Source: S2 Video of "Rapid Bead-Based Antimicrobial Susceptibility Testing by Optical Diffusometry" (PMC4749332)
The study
The authors use microscope recordings of the movement of antibody-coated polystyrene beads, analysed by image cross-correlation, as a readout of bacteria bound to the beads, with the aim of testing antibiotic susceptibility quickly.

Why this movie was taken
It looks at single beads with different numbers of live Pseudomonas aeruginosa (ATCC 27853, a motile rod, about 0.5-1 × 1.5-3 µm) attached after 1 h of incubation. The beads are 2 µm across, fluorescent (emission 540 nm) and coated with anti-P. aeruginosa antibody; no stain for the bacteria is described. The sample is a thin liquid layer (110 µm spacer) under a cover glass, focused at mid-height, 40× objective. Clips seem to be shown one after another; a printed label such as "P w/ 4LB" means particle with 4 live bacteria. The first frame has no label, so its condition is unsure. Images were recorded every 0.1 s, for at least 20 s; playback speed is not stated. No scale bar or clock is visible in the two frames seen.

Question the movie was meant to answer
How does a single bead move when different numbers of live bacteria are attached to it?

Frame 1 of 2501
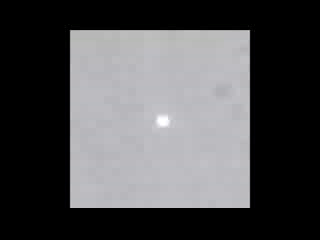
The system is a 2 µm bead coated with antibodies, a foreign load for any *Pseudomonas aeruginosa* cell they capture. The antibodies hold the bacterium by its surface antigens, but a live cell can still burn energy to turn its single polar flagellum, driven by ion flow through the motor. A bare bead this size should only jitter as water molecules strike it, about 0.3 µm per 0.1 s in room-temperature water. Bound bacteria should pull this two ways: their bodies add drag and slow diffusion, while working flagella can push or spin the whole complex. Several cells may add their thrust or partly cancel it, depending on how they are oriented around the bead. The experiment probes this balance by comparing beads with different numbers of live cells; an antibiotic that stops motility or growth should shift it.

At this moment one bead lies alone in the liquid, its fluorescence forming a single compact spot. No rod-shaped cell can be made out on it, but the bacteria carry no described stain and the image is coarse, so this does not show the bead is bare. The faint darker patch farther off cannot be identified. With no label and a single time point, neither bacterial load nor motility can be judged yet; this is the starting position.

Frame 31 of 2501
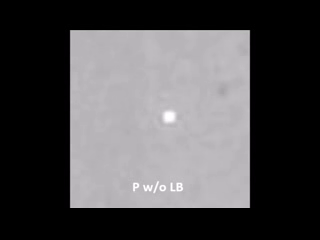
The label "P w/o LB" now identifies this as the control, a particle without live bacteria, and the first frame appears to belong to the same clip. With no flagellar motor attached, the bead should move only because water molecules strike it unevenly, while viscous drag erases each push almost at once.

The bead shows almost no displacement at first, then wanders in small, uneven steps and backs up slightly at the end. Its net shift is a little over half its apparent diameter, roughly 1 µm if the spot represents the 2 µm bead. That is compatible with free diffusion over one to a few seconds, though the playback timing is uncertain. Most steps share a direction, but a short random walk can do this by chance. The darker patch stays nearly in place, which argues against a shift of the whole view; a weak flow remains possible if that patch is fixed to the glass. This bead sets the passive baseline for judging the added drag or thrust of attached cells.

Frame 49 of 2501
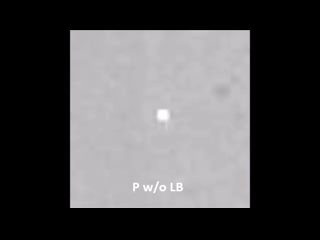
The control bead keeps diffusing passively, carried by uneven hits from water molecules, with no sign of sustained propulsion. Its largest move comes first, about a third of its apparent diameter. It then turns partly sideways, gives back some of that sideways shift and barely moves at the end. The net shift is about half a diameter, near 1 µm if the spot matches the bead. If the clip shows the 20 s recording in full, about 25 movie frames pass per second, and Stokes-Einstein diffusion in room-temperature water predicts about 0.8 µm over this interval, so the distance fits.

The bead now drifts mostly against its earlier direction along one axis, and the changing step size and partial reversal suit a random walk better than steady thrust. The spot stays compact, so the bead probably remains near focus. The faint streak beside it is most likely a compression trace, not a flagellum, which is unlabelled and far too thin to resolve here.

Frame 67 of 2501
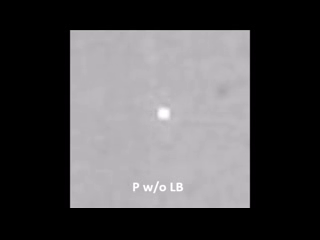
The control bead stays passive, and its thermal steps now largely cancel, so the walk nearly stalls. The bead barely moves at first, slips sideways by about a sixth of its apparent diameter, then gives back about half of that while stepping at right angles, and is almost still at the end. The net shift is only about an eighth of a diameter, roughly 0.3 µm if the spot matches the bead. That is well below the 0.8 µm typical for free diffusion at about 25 movie frames per second, but a random walk sometimes does return near its start.

The earlier drift does not continue, which weakens the idea of steady flow and shows why displacements must be averaged over many steps. The bead stays compact, so there is no clear sign it has left focus. The streak beside it has gone, supporting a compression trace rather than an attached structure.

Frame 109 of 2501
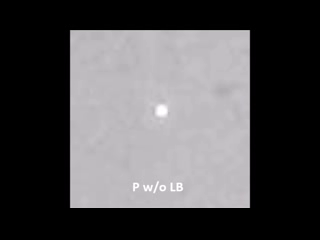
The control bead keeps diffusing by thermal collisions alone, and its path turns too often to look propelled. It creeps a little at first, then moves sideways by about a fifth of its apparent diameter. It continues obliquely, turns roughly at right angles, and finally falls partly back. The net shift is about 0.4 diameter, or 0.8 µm if the spot matches the bead, although the summed steps are about two and a half times longer. At this scale viscosity leaves no coasting, so the bead keeps no direction. Active thrust would tend to show as persistent or looping runs, and neither appears.

Free diffusion at about 25 movie frames per second would typically give 1.3 µm here, so this stretch is somewhat short but unremarkable for one path. If glow enlarges the spot, the distances are underestimated. The darker patch changes outline but stays nearly in place, so whole-view drift does not explain the bead's turns.

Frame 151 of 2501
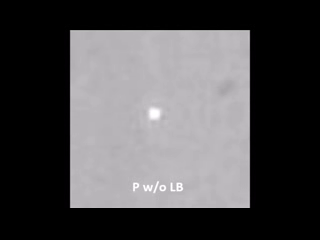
The control bead is still driven only by thermal collisions, and this stretch shows how uneven that drive is. The bead creeps at first, steps sideways twice by about a fifth of its apparent diameter, and almost stalls. It then jumps about a third of a diameter the same way and turns sharply, partly back. The sideways steps mostly agree, so the net shift is about 0.7 diameter, or 1.4 µm if the spot matches the bead. Bursts and pauses like these need no motor, because random hits sometimes add up and sometimes cancel.

The distance is close to the 1.3 µm expected for free diffusion at about 25 movie frames per second. A few consecutive steps in one direction are therefore weak evidence of flagellar thrust.

The darker patch changes outline but stays put, so it is unlikely to be a freely swimming *P. aeruginosa*, which typically covers tens of micrometres per second.

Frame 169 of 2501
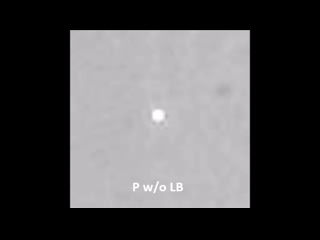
The control bead keeps diffusing under thermal collisions alone. It steps sideways twice, each by about a sixth of its apparent diameter, gives back roughly one step, then moves forward again, slightly obliquely. The net shift is a little under a third of a diameter, or 0.6 µm if the spot matches the bead. At about 25 movie frames per second, Stokes-Einstein diffusion predicts a root-mean-square shift of about 0.8 µm here, so the distance fits, although one short path is a weak test.

The reversal shows that the bead keeps no memory of its direction. It probably also rotates by thermal torque, but a uniformly fluorescent sphere hides that, so any spinning by attached cells may show only as a curved or looping path.

The dark specks that appear beside the bead at the end are probably compression traces, and too brief to count as captured bacteria. The distant patch does not follow the bead, which again argues against whole-view drift.

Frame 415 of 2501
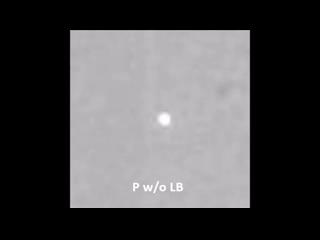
The control bead still diffuses passively, and its path stays tangled rather than directed. It shifts sideways by just over a quarter of its apparent diameter, backs up partway, turns obliquely, then makes its longest step, nearly half a diameter, before retreating a little. The net shift is about 0.7 diameter, or 1.4 µm if the spot matches the bead, and over this long stretch the bead never strays more than about one diameter. Successive moves show no memory of direction, which is what thermal collisions produce without a flagellar motor.

Free diffusion at about 25 movie frames per second predicts about 3 µm for this interval, so the bead falls short. One path could do so by chance, but a glow-enlarged spot that makes me underestimate distances, playback slower than assumed, or extra drag are also possible. This movie cannot separate them, so beads are better compared with this one than with theory.

The dark specks beside the bead do not persist, so they were not captured cells.

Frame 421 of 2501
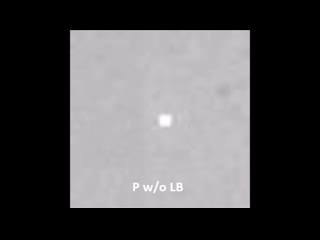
The control bead makes only a small thermal step, about a tenth of its apparent diameter, or 0.2 µm if the spot matches the bead. With no live cell attached, the likely cause is a brief imbalance in water-molecule collisions, which viscosity damps at once.

Free diffusion over six movie frames at about 25 per second would typically give about 0.5 µm. The step is smaller but within chance, so it says little by itself.

The bead's abruptly square outline is probably a compression change, since a rigid polystyrene sphere cannot deform this way and the background brightens at the same time. It is not evidence of a captured *P. aeruginosa* cell, and it makes so small a shift uncertain. The distant patch stays in place, so whole-view drift again looks unlikely.

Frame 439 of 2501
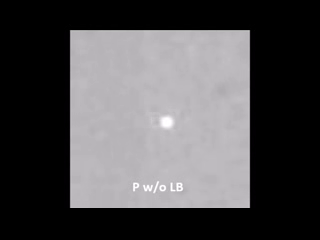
The control bead is still moved by thermal collisions alone, and its brief run of agreeing steps soon dies out. It moves obliquely by about a seventh of its apparent diameter, slips sideways by a similar amount, nearly stalls, then gives back part of the sideways shift. The net displacement is about a fifth of a diameter, or 0.4 µm if the spot matches the bead. Viscosity stops each push almost at once, so the first two steps give the bead no momentum to carry onward.

At about 25 movie frames per second, free diffusion would typically give about 0.8 µm. A shift this short is common by chance. The first step is the least certain, because the bead's square outline rounds out over the same moments; that recovery supports a compression change rather than attached material. The distant patch does not follow the bead, so it gives no sign that the whole view moved.

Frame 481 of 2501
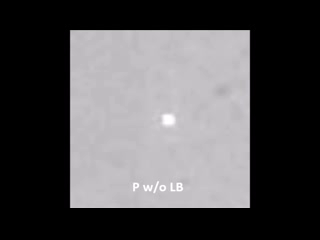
The control bead continues to diffuse passively, each thermal push dying out in viscous drag before the next one redirects it. It first slips sideways by about a sixth of its apparent diameter and almost stalls. It then gives up most of that shift and turns at right angles for three small steps that broadly agree, ending about a fifth of a diameter away, or 0.45 µm if the spot matches the bead. Three agreeing steps without any motor show again how little a short run says about flagellar thrust.

The net shift is well short of the 1.3 µm expected for free diffusion at about 25 movie frames per second. This shortfall has now recurred, so chance alone is less likely; a glow-enlarged spot, slower playback or extra drag remain possible. The square outline returns with the brighter background, again suggesting compression rather than attached cells.

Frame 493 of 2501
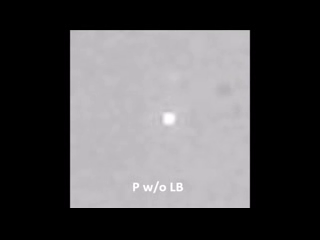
The control bead barely moves: thermal collisions nudge it obliquely at first by about a tenth of its apparent diameter, a smaller, partly reversing step follows, and it is almost still at the end. The net shift is a little over a tenth of a diameter, or 0.2-0.3 µm if the spot matches the bead. Viscosity stops each push almost at once, so a pause like this needs no tether or captured cell.

At about 25 movie frames per second, free diffusion would typically give about 0.7 µm, and roughly one bead in six to ten would move this little by chance, so the interval adds little to the shortfall seen before. The first step is also uncertain, because the bead's outline changes from blocky to compact at the same time, probably through compression. The faint bands that flank the bead then fade, which suits compression better than attached *P. aeruginosa*.

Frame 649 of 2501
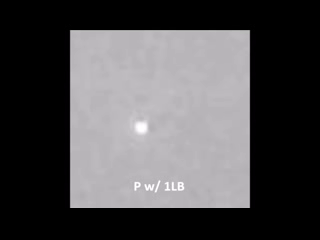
A new bead, labelled "P w/ 1LB", is now driven by its single live *P. aeruginosa*, and midway the drive reverses, as a flagellar motor does when it switches direction. The bead first runs about 2.3 apparent diameters along a gentle curve. It then turns back by about 160 degrees and retraces its path to within about a fifth of a diameter, before continuing on a curve that now bends the other way. By the end it has backed up about 3 diameters, or 6 µm if the spot matches the bead. The control never moved more than about three quarters of a diameter in 55 movie frames; this bead covers up to three.

At this scale nothing coasts, so a rigid bead and cell should retrace their own arc when the motor turns the other way. *P. aeruginosa* swims by such run-reverse cycles, pushing and pulling with one polar flagellum (PMC13584743). A diffuse dark smudge, probably the cell, sits ahead and to one side on the first run and mostly trails after the reversal, so the complex backs up without turning around. The flagellum is not visible, and a flow that happened to reverse is possible but less likely.

If the clip lasts 20 s, the speed is about 2.7 µm/s, well below free swimming, as a 2 µm load should cause.

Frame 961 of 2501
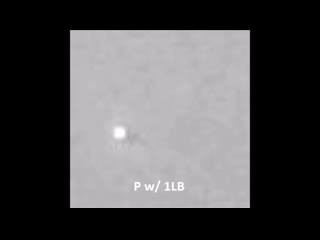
The single *P. aeruginosa* cell reverses its drive once more and then carries its bead round a complete loop, as expected when a flagellum pushes off-centre and so supplies torque as well as thrust. The bead backs along its curve for about two more diameters, turns back by about 160 degrees, and goes over its own arc to within a quarter to half a diameter. It then keeps turning one way through a full circle about 4 apparent diameters, or 8 µm, across. Both the sense of turning and the direction of travel flip together, which a switching motor on a fixed mount explains and thermal turns do not. If the clip lasts 20 s, the loop takes about 11 s at a nearly constant speed of 2.7 µm/s.

A dark smudge about as long as a rod goes round with the bead, staying about 20 to 60 degrees to the inner side of its heading. It therefore leads the motion and cannot be a trace left behind, so it is probably the attached cell, held rigidly. In other work, beads carrying one or a few bacteria follow helices set by a near-constant force and torque (PMC5604384). Swirling flow would not explain two retraced reversals, and the bead staying in focus means the loop lies nearly in the plane of view.

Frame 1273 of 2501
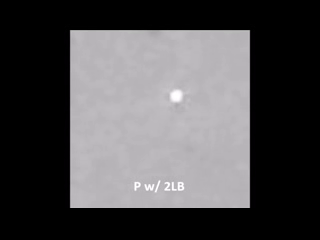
The single-cell bead goes on round its loop until its clip ends, and a new bead then appears, labelled "P w/ 2LB". Its two live *P. aeruginosa* cells seem to push it together only at first: it runs about 1.6 apparent diameters, or 3 µm, nearly straight, then drops into a small irregular wander that adds a net two thirds of a diameter over a much longer stretch. The jump between clips is not travel.

The opening run is twice as far as the control ever went in equal time, and its small steps agree in direction, so chance is unlikely; flagellar thrust is the simplest cause, and a brief flow the alternative. During the wander, net steps of about 0.1 to 0.5 diameter need no motor. Two cells on different sides may push against each other while adding drag, or one or both may have stopped. Spinning in place stays hidden, because the bead is uniform. A faint dark smudge keeps to one side of the bead rather than circling it as in the single-cell clip, but it does not resolve two cells and could be partly compression. More cells evidently need not mean faster travel.

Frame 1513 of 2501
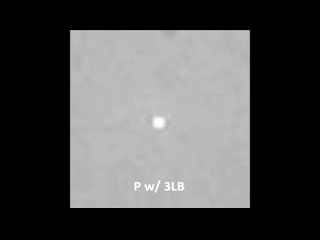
The two-cell bead alternates between unsteady wandering and a short straight run, as expected if its *P. aeruginosa* cells push in competing directions or only intermittently. It wanders away from its earlier position in steps of unequal size, with pauses and turns. Just before the clip ends it runs almost straight for about 0.9 apparent diameter, or 1.9 µm if the spot matches the bead, in little more than a second if the clip lasts 20 s.

That run is longer than any the control made in the same time, and its small steps agree closely, which favours flagellar thrust. Over the whole two-cell clip the bead also spreads about twice as fast as the control, although the attached bodies should slow passive diffusion. There is no loop like that of the single-cell bead, and the faint dark traces do not show how the two cells sit. A passing flow remains possible.

The label then reads "P w/ 3LB", so the last position belongs to a new bead with three live cells. Its motion cannot be judged yet, and the jump between clips is not travel.

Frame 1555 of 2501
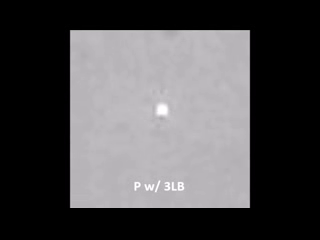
The three-cell bead goes from near-stasis to a fast, directed run, as would happen if its attached *P. aeruginosa* cells first push in conflicting directions or rest, and one or more then drives the complex. Its first three steps are small and partly cancel, none above a fifth of its apparent diameter. The next three lengthen from about 0.3 to 0.5 diameter and head broadly the same way, veering sideways at the end.

The net shift is about one diameter, or 2 µm if the spot matches the bead. During the run the bead moves about as fast as the single-cell bead did, 2.5 to 3 µm/s if the clip lasts 20 s, and it curves in one sense. That suggests flagellar thrust with some torque; chance diffusion is unlikely to keep such long steps aligned, though a brief flow cannot be excluded.

The dark marks round the bead lie on several sides at once and follow no clear direction, so they are probably compression traces. They neither show a pushing cell nor let three cells be counted.

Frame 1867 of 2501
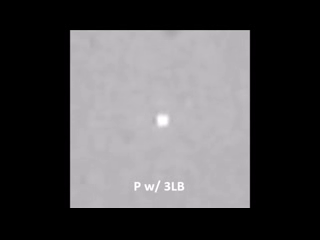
The three-cell bead carries its run a little further, turns sharply back and then stops being propelled, as if its *P. aeruginosa* flagella first switch direction and then stall or cancel. It continues for about 0.8 apparent diameter, comes back about one diameter within the next second or so, and so closes a narrow loop. From then on it only jitters, moving a net third of a diameter over most of the interval.

The sharp turn resembles the reversals of the single-cell bead, but here the way back does not follow the way out closely, so a change in which cells push would fit as well. The later jitter has no memory of direction. Its mean-square displacement grows at only about 40% of the control's rate, as expected if three dead-weight bodies add drag to a passive bead, although a different playback rate or focus could also shrink it. No tight circling shows in the path; spinning in place would stay hidden.

The dark traces lie on one side or both without matching the heading, so they do not reveal a pushing cell.

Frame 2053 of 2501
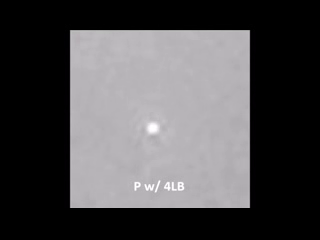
The three-cell bead stays sluggish to the end of its clip, as expected if its *P. aeruginosa* cells mostly add drag while their thrust cancels or has stopped. It creeps mainly one way in steps of about 0.1 to 0.25 apparent diameter, ending under half a diameter away, or 0.9 µm if the spot matches the bead. Thermal diffusion alone could do this; agreeing small steps also occurred in the control. Spinning in place remains hidden by the uniform bead.

The label then reads "P w/ 4LB", so a new bead carries four live cells, and the jump between clips is not travel. It hesitates briefly and then sets off steadily one way, covering about 0.9 diameter, or 1.8 µm, far more than the three-cell bead did in equal time. Four cells should add more drag, so either their flagella give net thrust, probably because they sit unevenly around the bead, or the liquid carries it. The mottled dark traces around this bead could be cells or compression, and cannot be counted.

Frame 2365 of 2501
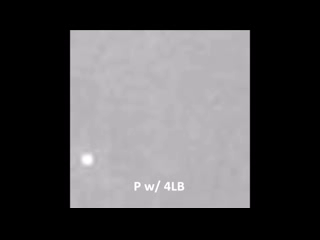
The four-cell bead makes the straightest long run in this movie, and the way it moves looks more like being carried by the liquid than being driven by *P. aeruginosa* flagella. All the larger steps head the same general way without reversing, and one is clearly slower. The bead ends nearly 6 apparent diameters away, or about 12 µm if the spot matches the bead, at roughly 1 µm/s if the clip lasts 20 s. The control's own jitter would typically add up to only about one diameter over this time, so chance alone cannot explain the run.

The drift is steady, and once it is taken away the remaining jitter is as random as the control's and slightly smaller, as a passive bead with extra drag would show in a slow flow. The single-cell bead was different: it moved nearly three times faster, curved and reversed. Off-centre flagella should curve the path, and thermal rotation should turn a thrust fixed to the bead. A weak, balanced push from several cells is still possible. A dark smudge stays on one side of the bead, roughly across its course, and cannot be resolved into cells. No passive neighbour is visible to settle it.

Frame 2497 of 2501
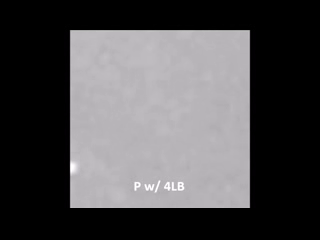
The four-cell bead keeps its course a little longer and then loses it, as if a carrying flow has faded or its *P. aeruginosa* flagella now push weakly or against each other. It takes two agreeing steps of about half an apparent diameter, then nearly stalls while slipping sideways, and finally creeps partly out of view. The net shift is about 1.4 diameters, or 2.8 µm if the spot matches the bead; its last position is less certain because the field edge cuts it.

At about 25 movie frames per second, free diffusion would typically give about 2.3 µm, so this stretch needs no thrust. The slowdown weakly counts against a steady flow, but diffusion could mask one, and the attached cells stay unresolved.

Across the movie, the single-cell bead's reversals and loop are the clearest sign of propulsion, and motion does not rise steadily with cell number. How cells are arranged and how active they are probably matter too, but one bead per condition cannot test this.

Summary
Antibodies on a 2 µm bead hold live *Pseudomonas aeruginosa* as cargo that can also act as an engine. Each bound body adds drag, while a turning polar flagellum can push or spin the complex, and thermal collisions jostle it throughout. There is no clock; each of the five clips fills about 500 movie frames, so about 25 frames per second if a clip shows 20 s. The control bead (frames 1–501) wandered randomly, with no memory of direction. The one-cell bead (506–1001) moved at about 2.7 µm/s, flipped direction twice (near 555 and 683), retraced its arc each time and then completed a loop about 8 µm across. The two-cell bead (1006–1501) ran straight at the start and again at the end, and wandered between. The three-cell bead (1506–2001) made one fast burst out and back (about 1535–1605), then jittered less than the control. The four-cell bead (from 2006) drifted almost straight at about 1 µm/s until about 2405, then stalled and partly left view.

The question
The movie answers this partly. A bead without live cells shows a plain random walk. One attached cell can drive it in curved, reversing runs (506–1001), which is firm evidence of propulsion for that bead. Two cells (1006–1061, 1471–1501) and three cells (1535–1605) gave brief runs beyond anything the control did, separated by long passive stretches. Four cells gave a steady drift whose remaining jitter was as random as the control's (2053–2405), so flow explains it at least as well as thrust. Movement therefore did not rise or fall steadily with cell number. One bead per condition, uncertain playback and scale, no passive neighbour and mostly unresolved cells mean the movie cannot establish a general relation.

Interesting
1. The one-cell bead reversed and went back over its own arc, while a rod-length smudge, probably the cell, led the bead on forward runs and mostly trailed it on the backward one (506–961). This is what a rigidly mounted, off-centre cell should do when its motor switches; free *P. aeruginosa* also alternates push and pull (PMC13584743). I am fairly confident. A labelled flagellum would show whether each flip coincides with a motor switch, and mutants that cannot switch should loop without retracing.

2. After its burst, the three-cell bead's mean-square displacement grew at only about 40% of the control's rate (1606–2001). The same cells may act first as motors and then as dead weight. My confidence is low, since focus or playback could differ between clips. Tracking many beads before and after a motor inhibitor, at a known frame rate, would test it.

3. One live cell increased bead motion, although added drag alone should reduce it. The same group reports that beads with motile *P. aeruginosa* explore more area than free beads, while dead or non-motile cells lower diffusivity (PMC5389350). The assay may therefore read motility as well as bound mass, and a drug that stops the motor could look different from one that stops growth. I am confident of the effect on this bead, but the implication is a guess. Comparing wild-type cells, non-flagellated *fliC* mutants and paralysed stator mutants, with passive beads as flow controls, would test it.

